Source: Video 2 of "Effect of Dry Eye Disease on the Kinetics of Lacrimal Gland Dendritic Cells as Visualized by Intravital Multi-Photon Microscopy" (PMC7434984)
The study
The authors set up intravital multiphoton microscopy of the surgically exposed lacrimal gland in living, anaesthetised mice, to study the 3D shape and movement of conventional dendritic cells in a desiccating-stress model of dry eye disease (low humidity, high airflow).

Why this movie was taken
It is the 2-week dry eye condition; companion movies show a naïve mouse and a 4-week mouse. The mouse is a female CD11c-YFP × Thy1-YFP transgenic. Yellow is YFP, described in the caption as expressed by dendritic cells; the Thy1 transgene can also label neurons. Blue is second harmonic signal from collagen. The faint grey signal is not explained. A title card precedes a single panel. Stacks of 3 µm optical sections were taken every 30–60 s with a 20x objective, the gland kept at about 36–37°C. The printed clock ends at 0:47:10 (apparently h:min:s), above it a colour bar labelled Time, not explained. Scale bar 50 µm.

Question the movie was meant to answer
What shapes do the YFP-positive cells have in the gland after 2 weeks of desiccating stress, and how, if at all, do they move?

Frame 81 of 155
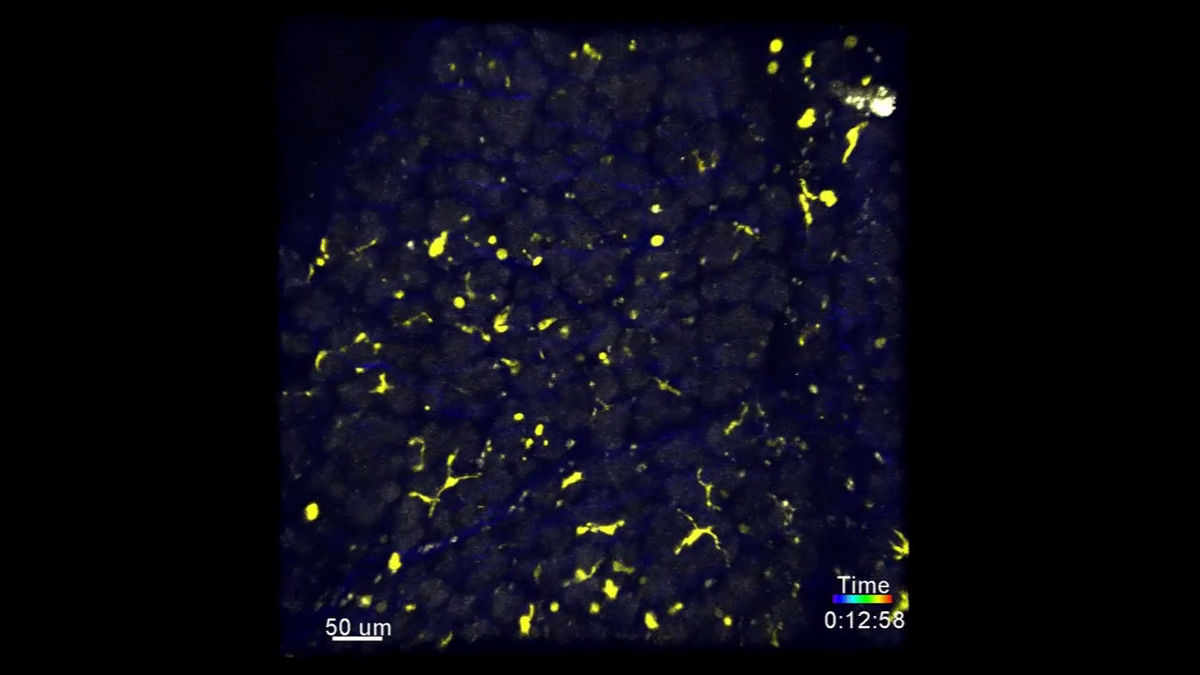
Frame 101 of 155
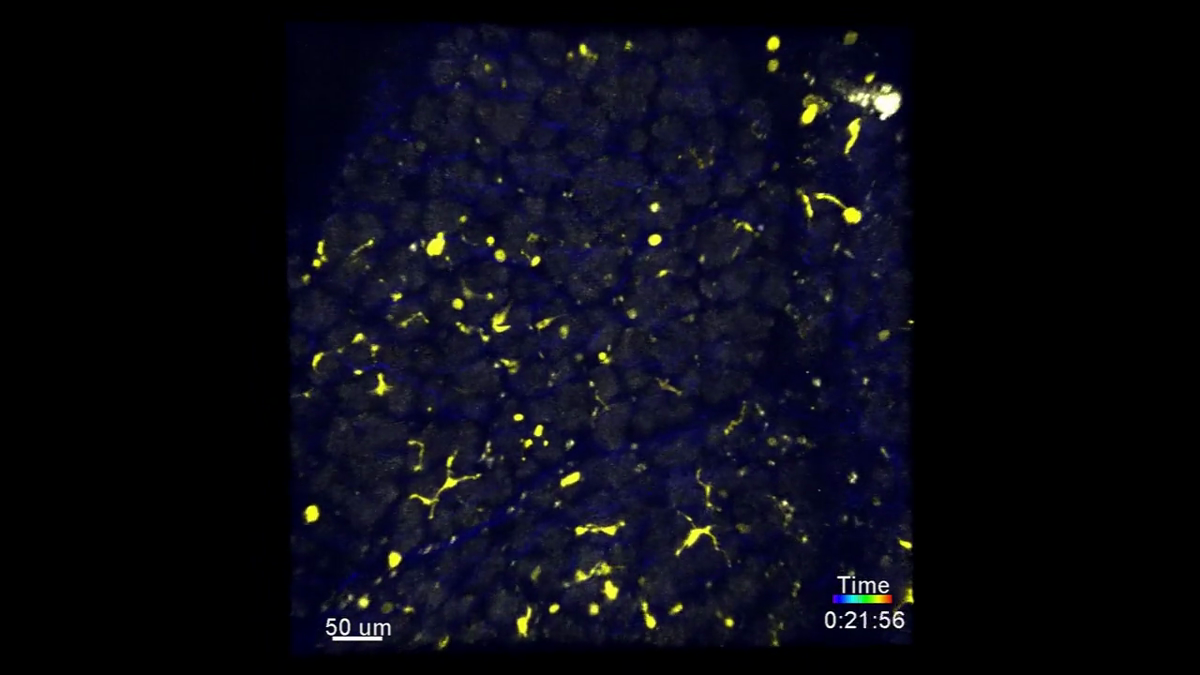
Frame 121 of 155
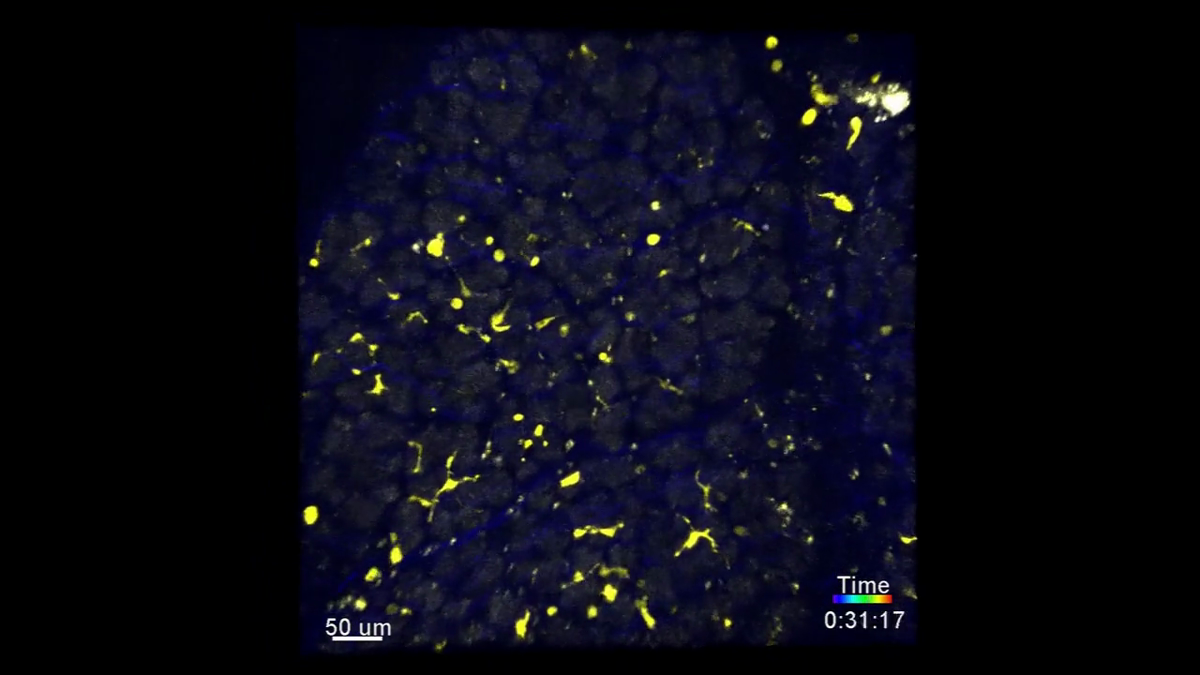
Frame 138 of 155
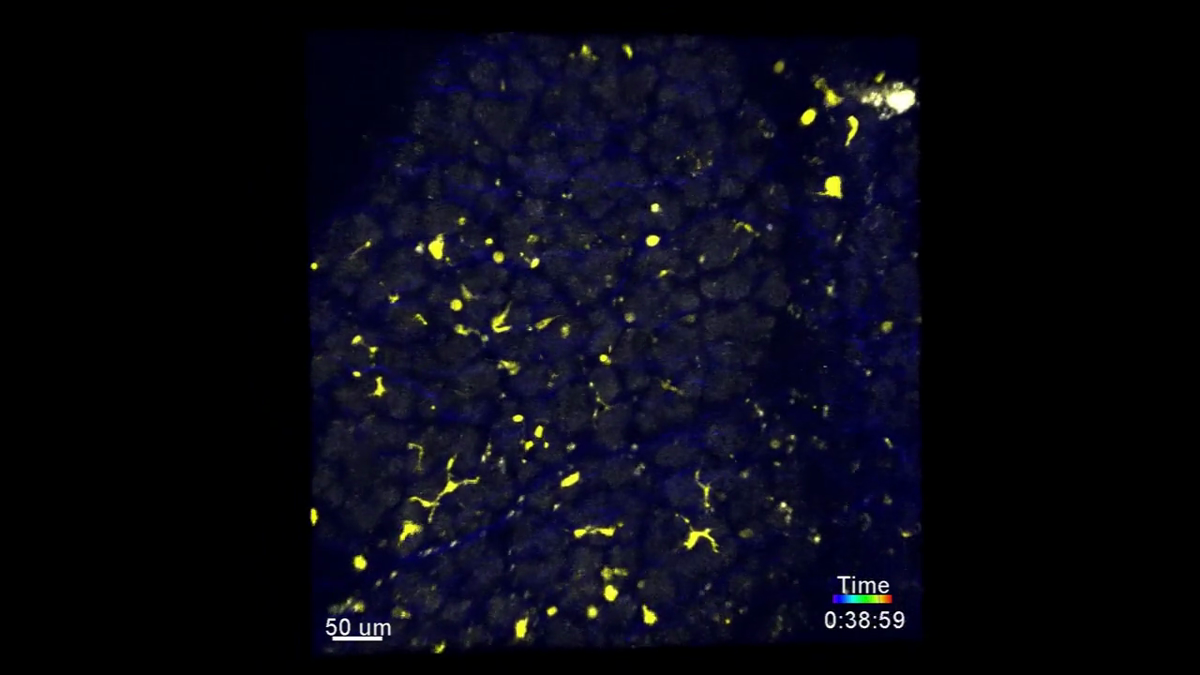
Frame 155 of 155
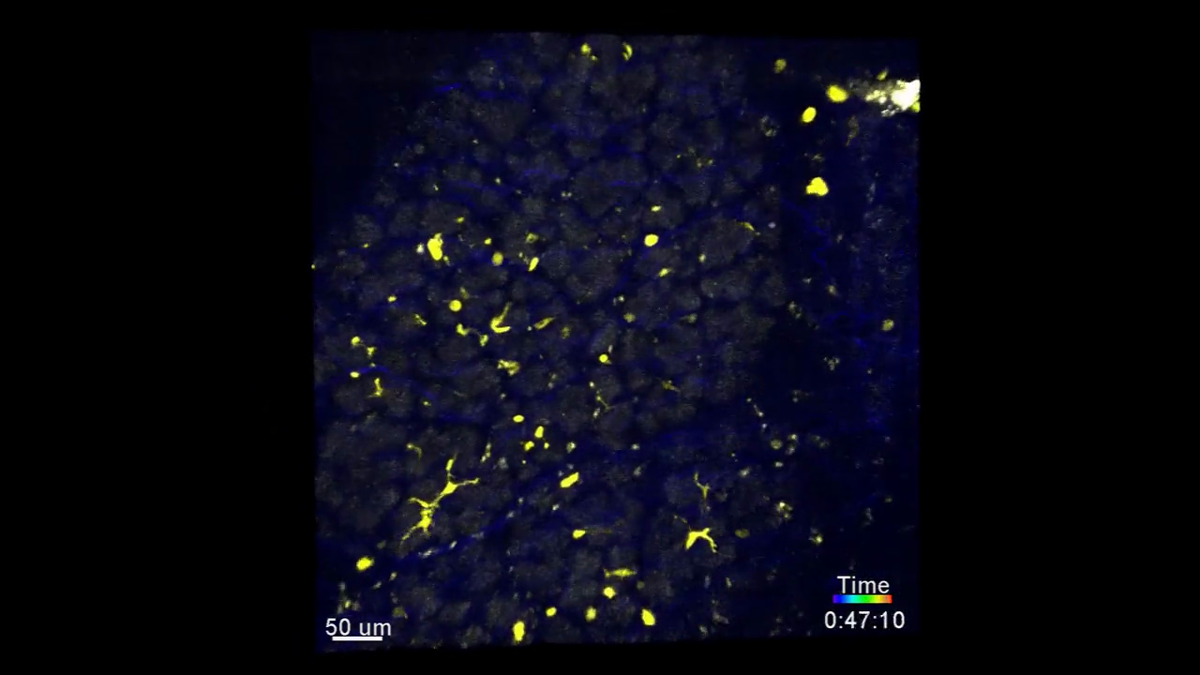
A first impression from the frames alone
A long-stationary round cell polarises, crawls off collagen and takes on a branched form where it meets a resident branched cell. Seen: the cell stays round and still for almost 28 min, then sends out a protrusion, travels (about 4, then about 2 µm/min), reaches a large branched cell whose main arms do not move, and ends with several short arms and a longer rear process. Inference: round and branched YFP-positive cells may be states of one cell, with arrival beside a resident cell, or leaving collagen, triggering the switch from crawling to an arm-bearing form. Counting round cells as a separate class or as recent arrivals could then mislead. Alternatives: overlap in depth makes the resident's processes look like the newcomer's arms, or the branching is only a brief crawling shape.

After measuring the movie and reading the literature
A compact dendritic cell crawls and sprouts arms
In a mouse tear gland under dry-eye stress, one compact immune cell that had barely moved for half an hour elongated, crawled about 50 µm and repeatedly gained and lost short arms, but its arms began before it reached a branched neighbour, and at least one other crawler changed shape with no other labelled cell within 10 µm.

Tissue dendritic cells can crawl with a compact body or sit with arms extended. The first reader proposed that one cell in the 2-week dry-eye lacrimal gland switched from the first form to the second on meeting a resident branched cell. It is one event, and the decisive test, resolving the two cells in depth, cannot be run on this movie.

The journey is real. Measured relative to the branched cell, with 16 repeated frames removed, the compact cell drifts about 9 µm in 28 min with hardly any arms, though it wobbles and is not strictly round. A protrusion appears at 30-33 min. The cell then moves at about 4.2 and later 2.8 µm/min towards the resident, whose main arms stay in place. Its last frames show several short arms and a thin tail.

The proposed trigger fits the timing poorly. With the resident's faint lower arm included, the outlines first touch in projection at frame 146. Two or three arms were already present at frames 141-144. At frame 147 the cell was compact, and it re-armed only at 153-155, when the two overlap and the movie ends. Some of that final outline could be the resident's.

An automated count tested the link more widely. Of 29 tracked objects, 6 tracks, at most 5 cells, moved more than 15 µm. Three of these 5 showed both compact and armed outlines. The upper-right crawler, seemingly the one in Figure 5A, was armed in 21 of 39 time points with no other YFP object within 10 µm, then rounded up. The focal cell was armed in 22 of 68 time points beyond 10 µm of any YFP object and 2 of 5 within it. Against a simple crawling explanation, 5 of 23 non-movers also showed both outlines, and one mover stayed compact. Hand-picked cells in the naive and 4-week movies change outline too, but were not counted.

So what is seen is fluctuation of outline in a few cells, including this one. Its cause is untested. A snapshot of roundness need not mark a separate cell class, but this does not overturn the paper's three-dimensional group averages, which the authors themselves read as a shift of state.

The kind of switch is known: dermal CD11c-YFP cells crawl at 3.7 µm/min and grow dendrites near parasites (PMC2583051), and migrating dendritic cells sprout and retract side protrusions in vitro (PMC7265309). What remains new is a single lacrimal-gland example.

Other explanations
1. Contact or proximity to the resident triggers branching (about 7%). For: final arms are at the resident; 2-3 arms appear at 5-9 µm. Against: arms at departure, compact at contact, armed outline of another mover more than 10 µm from any YFP object. One event, about 4 min of projected contact.

2. Overlap in depth makes resident arms look like the newcomer's (about 15% as the main cause of the final outline). For: saturated single-view rendering, and the newcomer covers the resident's faint lower arm. Against: the lower lobe and rear process lie where the resident had no signal, and arms at 141-144 precede overlap. Needs z-stacks.

3. Leaving collagen is the trigger (about 4%). For: a faint blue strand lies beside the start. Against: the first protrusion forms while the body is still there. One event; collagen contact was not measured.

4. Drift, focus or display artefact (about 4%). Against: motion is relative to the resident and repeats were removed. For: the volume shifts slowly and clips a cell at the left edge, so thin processes could enter or leave the imaged depth.

Cell identity (dendritic cell, monocyte-derived cell or macrophage) is not resolved by YFP in this movie.

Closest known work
Nearest: PMC2583051 (opened at matching passages). Dermal CD11c-YFP cells in mouse skin, rounder with few dendrites, crawl at 3.7 µm/min with a polarised shape, and within 20 min of parasite injection slow down and grow multiple dendrites. Same: crawling and branched outlines as switchable states, similar speed. Differs: skin, microbial trigger, arrest. Left as new: only a lacrimal-gland instance, with transient arms beside a resident cell.

PMC7265309 (opened): migrating dendritic cells push out several competing protrusions at path choices and retract all but one. Same: transient side arms during crawling. Differs: in vitro.

PMC7227427 (opened): companion corneal study; nerve-contacting cDCs are larger and, in naive mice, less spherical; slower in dry eye. Same: shape and motion related to contact. Differs: nerves, group comparisons.

PMC3174247 (opened): amoeboid and dendriform CD11c-YFP cells in brain; no single-cell switch in the passages read.

PMC7434984 (source, opened): group-level sphericity and motility.

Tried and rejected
The first registration script failed and was rewritten. A strict threshold kept only the resident's body and overstated the gap; a lower one recovered most arms, and adding the faint lower arm gave the final distances. Hand-placed static round controls were not found; replaced by the automated census, in which 6 of 23 non-movers were almost always compact and 12 of 23 almost always armed, so the arm measure separates the two outlines. One mover (frames 68-90) lies near other YFP objects and may be an imperfect track. Six literature searches (19-21, 25, 26, 34) found no report of contact between dendritic cells triggering branching; absence from these searches is weak evidence.

